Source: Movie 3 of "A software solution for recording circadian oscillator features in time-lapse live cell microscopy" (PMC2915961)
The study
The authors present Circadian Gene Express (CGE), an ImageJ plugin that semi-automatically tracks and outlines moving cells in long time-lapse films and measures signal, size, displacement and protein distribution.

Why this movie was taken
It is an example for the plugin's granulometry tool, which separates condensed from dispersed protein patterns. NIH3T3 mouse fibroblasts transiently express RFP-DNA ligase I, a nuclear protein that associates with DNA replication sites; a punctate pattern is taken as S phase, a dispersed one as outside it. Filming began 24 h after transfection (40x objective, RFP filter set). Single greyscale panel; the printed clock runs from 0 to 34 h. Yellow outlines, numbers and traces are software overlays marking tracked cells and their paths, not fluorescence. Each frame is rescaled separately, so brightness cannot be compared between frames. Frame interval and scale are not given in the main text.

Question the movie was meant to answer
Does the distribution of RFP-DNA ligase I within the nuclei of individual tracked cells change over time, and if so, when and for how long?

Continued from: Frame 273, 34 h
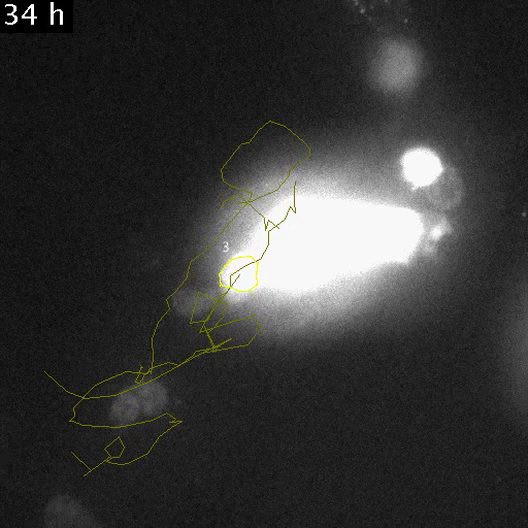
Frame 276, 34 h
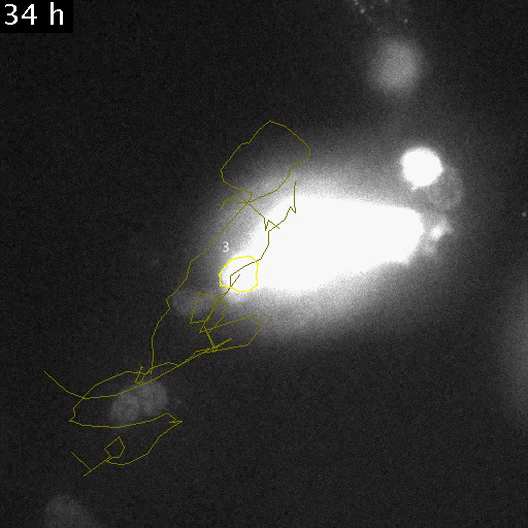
The cells have no new behaviour to show here, because each half-hourly image fills four frames and this is the last one still held on screen. Cell 3 stays against the saturated mass with its ligase pattern unreadable, the paired nuclei keep their dark gaps, and the compact body stays round and undivided. The stillness is therefore not evidence that migration, blebbing or replication has paused.

The film ends with a partial answer. Ligase does gather and disperse within single nuclei, and cells 1 and 2 each go through a clustered phase lasting hours before dividing, clearly in cell 2 and very probably in cell 1. Cell 3's clustered phase has a visible start but no measured end. Those durations are good to about half an hour at each end and are probably minimum estimates of S phase, because fine early foci could have been missed.

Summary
DNA ligase I seals nicks in newly copied DNA. Other work shows that it joins PCNA at active forks, so it clusters during S phase and otherwise spreads through the nucleus. These fibroblasts, imaged every half hour, change pattern asynchronously while they crawl. Cell 1's ligase is even at 0 h, mottled at 7–10 h, and even again by about 12 h. Foci build from about 14 h and disperse between 20 and 20.5 h. Its nucleus narrows, then its ligase spreads at 26 h, and small nuclei replace it from 26.5 h, so it very probably divided. Cell 2 clusters ligase from 17 h, is even by 22 h and divides at 30.5–31.5 h: its ligase spreads into two patches and then refills two small nuclei. Cell 3 changes from even at 20 h to uneven at 21 h, with coarse clusters at 24–30 h before glare hides its pattern. Another nucleus stays clumped from 10.5 h to about 24 h without dividing, so its pattern may be slow S phase or stress. Other cells look stressed: some bright nuclei repeatedly spill ligase into the cytoplasm, one collapses at about 25 h, a cell at the field edge rounds up and vanishes by 27 h, and the hazy cell never concentrates ligase in its nucleus.

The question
The movie answers this partly. Ligase distribution clearly changes within single nuclei: cell 1 goes from even (0 h) through mottled (7 h) to focal (20 h), cell 2 is focal at 20 h and even at 28 h, and cell 3 is even at 20 h and clumped at 28 h. Resolvable foci last about six hours in cell 1 (14 to 20 h) and nearly five in cell 2 (17 to 21.5–22 h). Cell 3's pattern lasts at least nine hours, with no readable end by 34 h. If these foci mark replication, the first two durations are probably minimum estimates of S phase, because fine early foci could be missed and focus varied. If cell 1's 7–10 h mottling is early replication, its S phase spans about 13 hours.

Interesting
1. Brightly expressing cells repeatedly leak ligase into the cytoplasm and recover, clearest at 3 h and 4.5–9 h, some within half an hour. This could be nuclear envelope rupture and repair, which in lamin-deficient mouse fibroblasts refills with half-times near 13 or 67 minutes (PMC4962089). I am moderately confident. Co-imaging an NLS reporter, lamin and cGAS or CHMP4B, across expression levels, would test it.

2. Cells 1 and 2 wait about six and nine hours between losing foci and dividing, against about two hours of G2 in HeLa cells (PMC3447815). This could be a long G2, perhaps from replication stress caused by excess ligase or by illumination. I have low to moderate confidence, because late foci may be missed and the cell types differ. PCNA plus a histone marker, with low-expression and low-light controls, would test it.

3. Cytoplasmic ligase granules appear before one nucleus collapses at about 25 h, and they later move apart from the compact body. They could be lysosomes or aggregates in a stressed cell, and the body a dying nucleus. I am moderately confident of stress and less sure of death, because glare hides the body briefly at 27–28 h. LysoTracker, an aggregate dye and a caspase reporter would test it.

